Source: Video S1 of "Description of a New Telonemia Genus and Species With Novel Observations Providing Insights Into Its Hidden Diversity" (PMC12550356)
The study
The authors isolate telonemids, small free-living heterotrophic protists with two flagella, from marine water samples, and characterise them by ribosomal gene sequencing, light microscopy and electron microscopy.

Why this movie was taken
It is part of the description of the external form and behaviour of living cells of Telonema blandense (strain BEAP0082, from Blanes Bay, NW Mediterranean). The culture is not pure: it also contains unidentified prokaryotes and other eukaryotes. No treatment is mentioned. Single panel, differential interference contrast on an inverted microscope with a 63x oil lens; no stain or fluorescent marker, so grey levels show optical relief only. Time-lapse of about 301 frames covering 2.73 h (about 33 s per frame if evenly spaced), stated as accelerated 230 times. No clock is printed. The white scale bar is unlabelled; the paper's matching light micrographs use 5 µm, but this is not stated for the movie.

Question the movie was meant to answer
What do the living cells look like over time, and how do their outline, position and contact with their surroundings behave?

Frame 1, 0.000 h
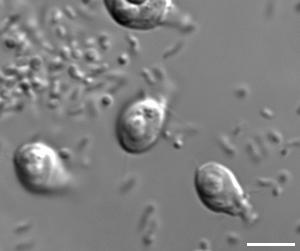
These are probably telonemids: single-celled, free-living predators that in other work take up bacteria and small eukaryotes by phagocytosis. A typical telonemid is pear-shaped, with two flagella emerging near a narrow, snout-like end where feeding has been described, and a layered cytoskeleton beneath the membrane that holds its shape. The movie asks how stable that shape is, and whether the cells stay put or move and interact with their surroundings over nearly three hours. Frames about half a minute apart cannot resolve flagellar beating.

At the start, three cells and part of a fourth rest among prokaryote-sized rods and spheres, probably potential food, densest in a loose cluster beside them. The lower cell shows the polarity best: its rounded body narrows to an irregular, lumpy tip, perhaps the snout or a soft cytoplasmic protrusion. The partly visible cell also extends a process, while the central cell looks more oval, perhaps because its narrow end is tilted. Faint threads beside it could be flagella or fine extensions. The rounded body inside the lower cell may be the nucleus or a food vacuole; DIC relief cannot separate them. The outlines are smooth and intact, but one frame cannot show whether the cells are attached, feeding or about to divide.

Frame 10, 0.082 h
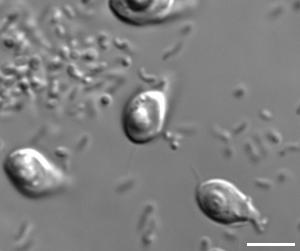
The cells are making small, separate shifts and swivels rather than swimming away, as if tethered or loosely touching the surface, while their pear-shaped bodies stay largely intact. Most surrounding prokaryotes hold their places, so this is cell movement and not drift of the field. The left cell shifts outward early and looks more clearly tapered. The central and lower cells stay nearly still until the last half-minute step, when they move in different directions. Flagellar pushing or changing adhesion could produce such jumps; sampling is too sparse to tell.

The lower cell's narrow tip becomes slimmer with a small forked end, so this region seems more pliable than the body, whose shape the cytoskeleton probably maintains. A fine thread becomes clear at its opposite, rounded end and persists as the cell moves; a fainter one lies behind the central cell. These could be flagella swept backward or adhesive extensions. No prey is visibly engulfed, despite prokaryotes near the central cell's narrow end.

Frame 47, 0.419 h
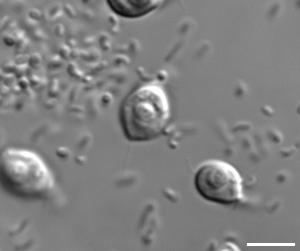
The cells are behaving like anchored bodies whose outline can change within minutes, so the body is more pliable than I suggested earlier. The lower cell loses its long forked tip and rounds into a compact teardrop, then moves toward the central cell in the last three minutes. Part of this may be tilt, since its narrow end blurs, but cytoplasmic retraction probably contributes. The central cell does the reverse first, stretching its narrow end toward a small sphere, then shortening and becoming angular at the rear. The sphere remains outside, so this could be probing, but no ingestion is visible.

The fine threads at both cells' rounded ends persist, and their far ends stay roughly in place while the bodies shift. That favours an adhesive tether over a swept-back flagellum, without excluding an attached flagellum. Another cell comes up against the lower cell near 0.31 h and mostly withdraws; rounding had already begun, so contact did not start it.

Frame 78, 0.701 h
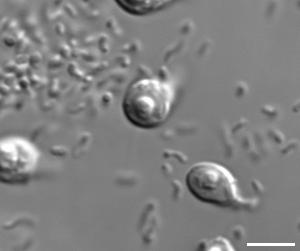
The cells make brief, reversible excursions, with the body itself buckling as well as the narrow end. The lower cell regrows a lumpy, forked tip by 0.464 h, swings it out of focus as it pivots near 0.655 h, and shows a slim, smoother process afterward. The earlier "retraction" was therefore probably partly tilt, though the changing lumps and forks still suggest soft cytoplasm.

At 0.519 h this cell lunges rear-first along the line of its thread and its side opens into a deep, hollow fold; within two minutes its rear is against the central cell and the fold is closing, and then it backs away. So the rounded body is not rigid: its surface can fold and recover. A shortening tether or flagellar pushing could drive the trip; the thread is not clear afterward. Several prokaryotes end up beside its rear and stay there as it leaves, with no ingestion visible.

The left cell gives the first sign of real departure. It rests until 0.573 h, rises far out of focus at 0.583 h and is gone from its place by 0.592 h, when a narrow tip with a straight filament shows at the field edge. A cell returns there by 0.610 h and moves inward by 0.692 h, probably the same one after a short swim.

The central cell stays in place but pivots. The ringed body in both resting cells favours a nucleus with nucleolus. Neither shows signs of dividing.

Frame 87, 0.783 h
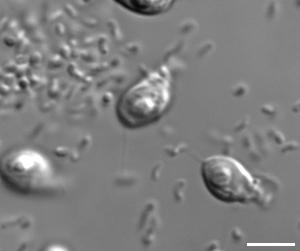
The lower and central cells remain held at their rear while the body and narrow end change shape. Between 0.728 and 0.746 h the lower cell steps away from the central cell, and its rear thread becomes clear again, running to the rods beside it, which largely hold their place. The thread was therefore probably hidden rather than lost, and the slightly pointed rear corner where it joins suggests tension. That strengthens the tether reading, though an attached flagellum could pull the same way.

In the same step its slim process becomes a broad, lumpy front, beside which a thin curved edge bows out and persists. A slender rod had lain beside the snout tip until 0.737 h, so the edge is most likely that prokaryote, now bent against the front; a looped flagellum is also possible. Nothing is seen entering.

The central cell elongates from 0.746 to 0.764 h as its lumpy narrow end returns to focus, so tilt contributes. A prokaryote-sized body lies against that end and becomes hard to separate from the lumps: contact is likely, ingestion unproven.

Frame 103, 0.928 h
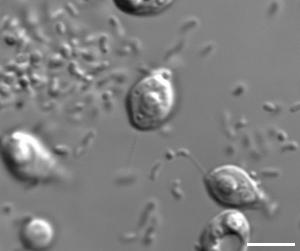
The cells keep their rear anchorage while the front ends are reshaped, and other cells now arrive among them. The central cell swings and rounds up at about 0.84 h, its narrow end shortening to a blunt knob. Its thread tilts with the body but keeps its far end near the same blurred rod, further support for a tether. From about 0.85 h the knob holds a small, ringed body that stays put: perhaps a captured prokaryote, or a vacuole or cytoplasmic lobe. Uptake is not shown.

The curved edge beside the lower cell's front switches between an arched and a straight form, still arched at 0.892 h, and from 0.901 h it is plainly a straight rod outside the cell. It was therefore probably a prokaryote flexing against the front all along, neither membrane nor prey taken in. The front slims by 0.928 h as another cell arrives against the lower cell's flank. That newcomer is bent around a large, smooth round space with a dense, domed body beside it, perhaps a vacuole and its contents; its identity is unclear. A smooth sphere also settles beside the left cell by 0.855 h, either a telonemid seen end-on or another eukaryote. The left cell swivels, then holds a more tapered pose.

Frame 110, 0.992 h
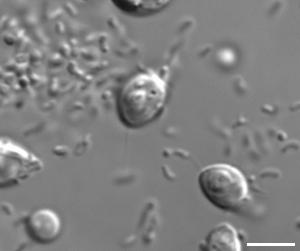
The newcomer beside the lower cell expels a rounded body, the clearest release of material from any cell so far. At 0.937 h the dense body lies just inside one flank, with the large round space beside it; by 0.956 h it bulges the outline, and at 0.965 h it protrudes as a sphere about two-fifths of the cell's width. It overlaps the cell again, out of focus, at 0.974 h and floats free at 0.983 h, while the space inside is gone. Because the sphere starts within the cell outline, ejection of a vacuole or its undigested contents fits better than two overlapping cells. A blurred sphere drifting beyond the central cell at 0.992 h is probably the same body carried away.

The lower and central cells remain anchored at the rear while tilting. Between 0.946 and 0.965 h the lower cell draws rear-first along its thread toward the rods, shortening the visible gap by about a quarter, as its front swings out of focus. The central cell moves off its front contact, leaving the small ringed body almost where it was. This weakens my earlier suggestion of capture: the body was more likely a prokaryote stuck outside the cell.

The left cell holds still until the last half-minute, then jumps outward and into focus, revealing a lumpy, granular narrow end like its neighbours'.

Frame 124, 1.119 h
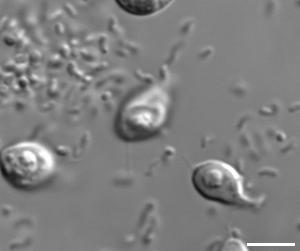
The cells can haul themselves to their anchor points and back. Between 0.992 and 1.010 h the central cell travels rear-first along its thread until it covers the blurred rod, stays there at 1.037 h, then withdraws by 1.056 h, uncovering the thread and the unmoved rod. Such fast, reversible travel suggests a flexible attachment. By 1.101–1.119 h two parallel lines run from its rear, but they may be the two edges of one out-of-focus thread, so they are weak evidence for two structures. Related species offer two precedents: attachment by one flagellum in one, and by a thin posterior pseudopodium in another (PMC8924772).

While displaced, the cell looks longer and creased, with a clear hollow at its rear and a thin, knobbed process in front, so surface folding, soft cytoplasm and tilt probably all contribute. The rods it had touched stay behind, supporting surface contact over capture.

The lower cell's front returns as a slim, hooked process only in the last step, while the prokaryotes near its thread rearrange, so that anchorage is less fixed. The left cell moves into view and tilts into an oval. The smooth sphere leaves without showing a narrow end, which makes an end-on telonemid less likely.

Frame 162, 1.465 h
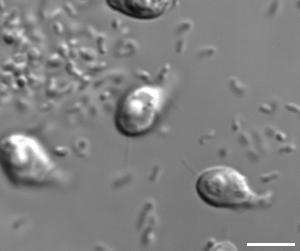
The cells remain held in place while they deform, tilt and recover. By 1.174 h the lower cell has moved rear-first over the small sphere near its thread, where it looks enlarged and deeply creased. By 1.238 h it is backing away with a pointed rear and a smooth body. Such quick recovery suggests reversible deformation, perhaps with a fold or tilt, and not damage. The slim front is clear again by 1.411 h.

Its thread lengthens into view at 1.465 h, but the sphere has gone from its far end and other small bodies there have rearranged. My earlier idea that it runs to the rods is therefore weaker; it may attach to the substrate, or be a flagellum.

The central cell rounds, then narrows, while its thread still points to the same rod. At 1.174 h a fine straight filament also projects from its narrow end. If that is a flagellum, as telonemid anatomy would predict, the rear threads are harder to explain as flagella. The left cell turns from a rounded to a tapered view. No ingestion or division is visible.

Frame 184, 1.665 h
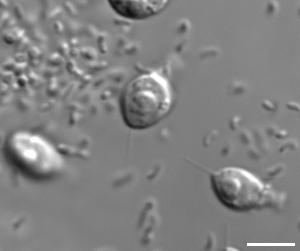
The lower cell stays tethered while pulling away from its attachment point. Its rear is drawn into a small beak at 1.602 h, exactly where the thread joins; by 1.629 h the body has moved outward and the exposed thread is longer and straight, while its far end stays nearly fixed. That looks like a filament under tension, and because it ends away from any visible prokaryote, the glass is the likelier anchor. An attached flagellum would look the same. The front changes meanwhile from a slim, hooked process to a broad, ragged one, while the main body keeps its general form.

The central cell tilts at about 1.565 h and by 1.602 h lies broad and angular in focus, its thread still behind it. Its ringed body, probably the nucleus, sits centrally, with granules gathered toward the front; two rods touch that end but remain outside.

The left cell holds its taper, then swings inward into an oval view in the last two minutes.

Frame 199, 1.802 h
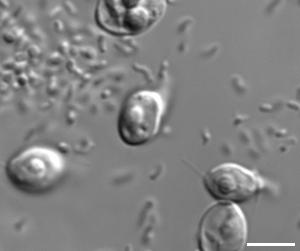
The cells are again making abrupt trips along their threads, separated by minutes of rest. The central cell holds its broad, angular pose until 1.738 h, then in one step is drawn rear-first toward its anchor, becoming longer and pointed behind. The rods at its front stay where they were, which settles that they were only touching it. It has partly returned by 1.802 h, creased along one flank and trailing a thin, clear veil, probably soft cytoplasm seen out of focus. A fine straight filament again projects beside its narrow end (1.747–1.793 h), strengthening the case for a flagellum there and an adhesive role for the rear thread.

The lower cell creeps toward its own anchor as its thread shortens. A neighbour whose thread pointed its way lands against its flank in the last step, so contact may be a by-product of such hauling.

The neighbour that has stayed partly visible beyond the prokaryote cluster shifts farther into view from 1.775 h. Its outline bulges into a lobe and then smooths, and it holds big rounded bodies, possibly food vacuoles. The left cell swings late, revealing a ringed body like the others' probable nucleus.

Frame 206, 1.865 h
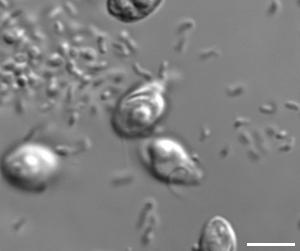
The lower cell makes its longest trip so far, and a simple shortening tether no longer explains it. It edges rear-first toward its anchor by 1.811 h and pauses. Between 1.820 and 1.838 h it lunges until it covers the thread's former far end and its rear lies well beyond, close against the central cell. A tether should stop pulling at its anchor, so flagellar thrust, release or reattachment probably contributes, unless the thread continued beyond focus.

A curved, slack filament then appears near its narrow end. It first runs toward the retreating neighbour's pointed tip, so it could be that cell's thread. It stays beside the lower cell after the neighbour backs off and rounds, and later curls near its front, which favours the lower cell's own flagellum.

The central cell changes from oval to tapered by 1.847 h, with curved creases around its probable nucleus, suggesting a folding surface or tilt. Rods at its front stay outside, and the contacting cells remain distinct, with no fusion or engulfment visible.

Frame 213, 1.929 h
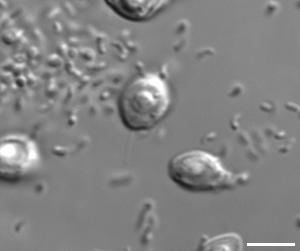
The lower cell now undoes its long trip, returning within minutes from a creased, bulky form to a smooth teardrop. It stays almost still beside the central cell until 1.893 h, then backs away; the largest step, between 1.911 and 1.920 h, also swings it around and brings a slim, knobbed front into focus. Flagellar thrust or elastic recoil from an attachment could drive this, but no rear thread is visible, so renewed anchorage cannot be confirmed. The curled filament moves with the cell at 1.911 h before disappearing from view, further evidence that it is this cell's own flagellum.

The central cell begins rounding by 1.893 h, before its neighbour's main departure, so separation did not trigger it. Its creases fade as its outline broadens, and its exposed thread still points toward the same rod: the surface folds reversibly, with tilt probably contributing.

The left cell jumps outward by 1.911 h, leaving nearby prokaryotes behind. No ingestion or division is visible.

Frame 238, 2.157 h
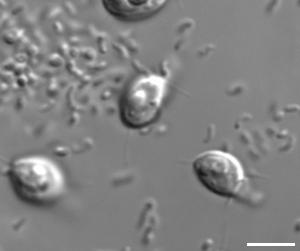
The cells now give the clearest sign that the rear threads are anchors and the flagella lie at the narrow end. At 2.157 h the lower cell shows two fine, straight filaments spreading from the base of its front, matching the telonemid flagellar number, plus a short thread at its pointed rear. From 1.975 h the central cell likewise holds a straight filament beside its narrow end while its rear thread still points to the same rod. The rear threads are therefore more probably adhesive strands than attached flagella. A thin posterior pseudopodium used for attachment is described in motionless cells of a related telonemid (PMC8924772) and would fit, though the threads' composition here is unknown.

The lower cell has moved outward and its rear has sharpened, with a thread again visible, by about 2.03 h, suggesting tension from renewed anchorage. The central cell narrows by 1.975 h, then stays nearly still.

The left cell jumps inward between 1.966 and 2.002 h, then advances front-first. By 2.120 h its narrow end is blurred and its rear drawn to a point, probably tilt plus tethering. No ingestion or division is visible.

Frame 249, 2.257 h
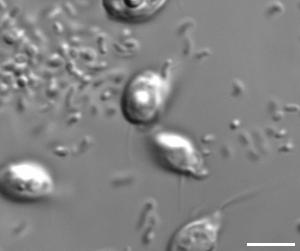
The telonemids now show filaments at the narrow end much more openly, strengthening the case that these are flagella. A newcomer settles against the lower cell by 2.193 h and both stay put until 2.230 h. By 2.239 h one cell lies blurred beside the central cell, two long filaments spreading from its narrow end, while another sits farther out, also with filaments at its tip. The outer one still has a dark hollow at its rear like the newcomer's, so the first is probably the lower cell, but the jump was too fast to follow. Flagellar thrust after losing anchorage could explain it; no rear thread is visible on the displaced cell.

The newcomer briefly contains a large, smooth round space, which becomes a creased hollow at the rear by 2.202 h and shrinks by 2.220 h. Unlike the release seen at 0.937–0.983 h, no body bulges out or floats free here, so a collapsing vacuole or a surface fold fits better. Contractile vacuoles without a fixed place are described in a related telonemid (PMC8924772).

The central cell tilts and rounds by 2.175 h while its rear thread persists; the left cell jumps outward in the last minute.

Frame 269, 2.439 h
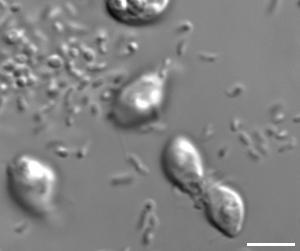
Two telonemids end up front to front through movement, and the dumbbell they form should not be mistaken for division. The outer cell enters fully by 2.348 h as a separate body and moves up beside the lower cell, whose knobbed tip meets its front flank by 2.411 h. This first contact breaks at once: at 2.430 h the lower cell has lifted partly out of focus, its snout clear of its partner and fine filaments crossing its neck. By 2.439 h it is back, its front broad and ragged, with both narrow ends side by side in a lumpy zone. Flagellar thrust probably brought them together, and so quick a parting argues for weak attachment. Surface adhesion or entangled soft cytoplasm could hold them; fusion or material exchange is not shown, and each keeps its own rounded body.

Before contact, fine filaments spread from near the lower cell's front at 2.284 h, and others flank the outer cell's necked, knobbed snout, further support for front-end flagella. Another cell passes out of focus over the left cell at 2.421 h, so some cells nearby are swimming free.

The central cell stays tethered as curved creases encircle its probable nucleus from 2.284 to 2.402 h, then vanish as it tilts into a broader taper. A rod beside its narrow end remains uneaten throughout. The left cell swivels mainly after 2.375 h.

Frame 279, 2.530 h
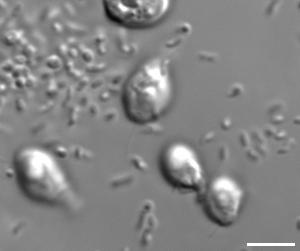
The front-to-front pair is coming apart, so their contact was probably reversible adhesion, with no sign of division or fusion. The ragged zone between them narrows to a slim bridge by 2.502 h, with both bodies almost still; then, within one step, the outer cell shortens and pulls back its visible snout. Tilt probably accounts for much of that rounding. A few lumps remain at the lower cell's knobbed tip, still close to its neighbour, so full release is not certain.

The central cell holds its pose until 2.521 h, then jumps forward and becomes a compact oval with a creased surface. Its thread stays straight until then, although a second rod, newly arrived, keeps pivoting beside its far end; the older blurred rod hardly moves. The thread fades from view short of both, so the anchor is as likely to be the glass as either prokaryote. After the jump the thread looks faint and curved, perhaps slack.

The left cell rocks, then from 2.502 h swings its narrow end into profile, showing a step at its base, and moves inward. A small prokaryote lies beside its rear, uneaten.

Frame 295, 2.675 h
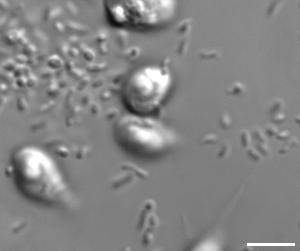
The pair lets go only after a second phase of contact, which points to weak, reversible adhesion. At 2.557 h the outer cell stands clear of its partner, its narrow end reappearing in a new direction with fine filaments, so its earlier "shortening" was mostly pivoting. By 2.575 h it is close again, and a tiny peg bridges the two flanks until 2.648 h while the outer cell keeps tilting.

The lower cell meanwhile swings its probable nucleus into focus and spreads a clear lobe beyond its granular body, the best view yet of soft front cytoplasm. A small bright sphere sits at the lobe's tip, perhaps captured prey or a cytoplasmic knob; uptake is not shown.

Both then leave within about a minute, no sphere remaining behind. At 2.657 h one cell hangs out of focus almost where the lower cell had been, long filaments trailing from its narrow end, while the outer cell's place is empty. By 2.666 h one cell lies against the central cell and another lies farther out, two filaments spreading from its narrow end. The first is therefore probably the lower cell, and flagellar thrust is likely. The central cell, its thread clear again until then, was already rounding before this contact.

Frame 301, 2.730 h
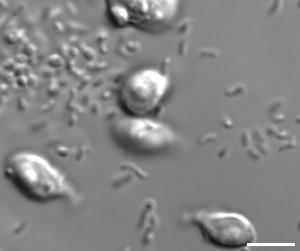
The outer telonemid now gives the clearest view of how these cells are built at the front, with two filaments attached beside the snout. It swings fully into view by 2.684 h, and by 2.703 h one fine filament spreads from each side of the base of its lumpy, knobbed tip. Both stay there until 2.721 h while the body barely moves, which fits two flagella and supports keeping the rear threads separate as probable adhesive strands. In the last step it pivots, blurring the tip and hiding the filaments, so tilt alone can remove them from view.

The left cell rests until 2.712 h, then within one step shifts rearward and into focus, showing granular cytoplasm and coming up against the prokaryote behind it, which stays outside. The central cell and its neighbour remain pressed together but distinct, with only small tilts.

The recording ends with no division or proven ingestion: the cells alternate rest with abrupt moves, and their front cytoplasm changes more than their rounded rear.

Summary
Telonemids combine a body that holds its general form with a pliable narrow end, and sit still for minutes between abrupt moves. Their cytoskeleton, layered in other work, probably maintains the body, although it can fold deeply and recover within minutes (0.52, 1.17 h); soft cytoplasm and tilt change the lumpy snout from slim to ragged (0.42–0.78 h, 1.67 h). The central cell stays tethered by a thread at its rounded end for most of the movie. It travels to its thread's far end and back (0.99–1.06 h); the lower cell goes beyond its thread's end (1.82–1.84 h), so a shortening tether cannot explain every trip. Filament pairs at the narrow end (2.16, 2.26, 2.70 h) are probably flagella, leaving the rounded-end threads as probable adhesive strands. One visiting cell expels a rounded body, probably a vacuole or its contents (0.94–0.98 h). Two cells touch by their snouts, part and touch again before separating (2.41–2.67 h). I called the rounded end "rear", but other telonemids swim with it leading (PMC8924772), so "rear-first" trips may be ordinary forward swimming. No division or proven ingestion occurs.

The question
The movie answers this partly. Outline is clear: cells are pear-shaped with granular cytoplasm, a probable nucleus and a changeable snout (0.000, 1.665, 2.730 h), although tilt often mimics rounding. Position is also clear for the central cell, which keeps returning near one site. The left cell leaves its place briefly (0.58–0.61 h), and the lower cell creeps, jumps and finally loses a certain identity (2.239 and 2.666 h). Contact is only partly answered: threads at the rounded end suggest tethering (0.928, 1.665 h), and cells touch without visible fusion or engulfment (2.439, 2.730 h). What the threads attach to, how flagella beat, whether nearby prokaryotes are eaten, and species identity remain unresolved.

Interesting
1. Threads at the rounded end stay straight and draw the body into a beak (1.602–1.665 h), suggesting tethers that let cells stay near prokaryotes. I am fairly confident of attachment, but not of composition: one related species attaches by a thin posterior pseudopodium and another by a flagellum (PMC8924772). Correlative electron microscopy would show whether the threads contain axonemes; gentle flow or laser cutting would test tension.

2. Cells rest, then move abruptly with the rounded end leading (0.99–1.01, 1.82–1.84 h). This could be thread-guided relocation or swimming on a leash. The movement is certain; its mechanism is not. High-speed imaging, with thread cutting, would separate flagellar thrust from thread shortening.

3. A visiting cell ejects a sphere about two-fifths of its own width (0.94–0.98 h), probably undigested food. Release is clear; the contents are not. Feeding labelled prey and following it into the ejected body would test this.

4. The narrow end forms lobes and touches another cell's narrow end (2.41–2.65 h). It could be a soft feeding or sensing surface, or accidental adhesion; starving cells of a related species attack their own kind (PMC8924772), but no attack shows here. Fluorescent prey, membrane dye and actin inhibitors, imaged in three dimensions, would test uptake and separate deformation from tilt.

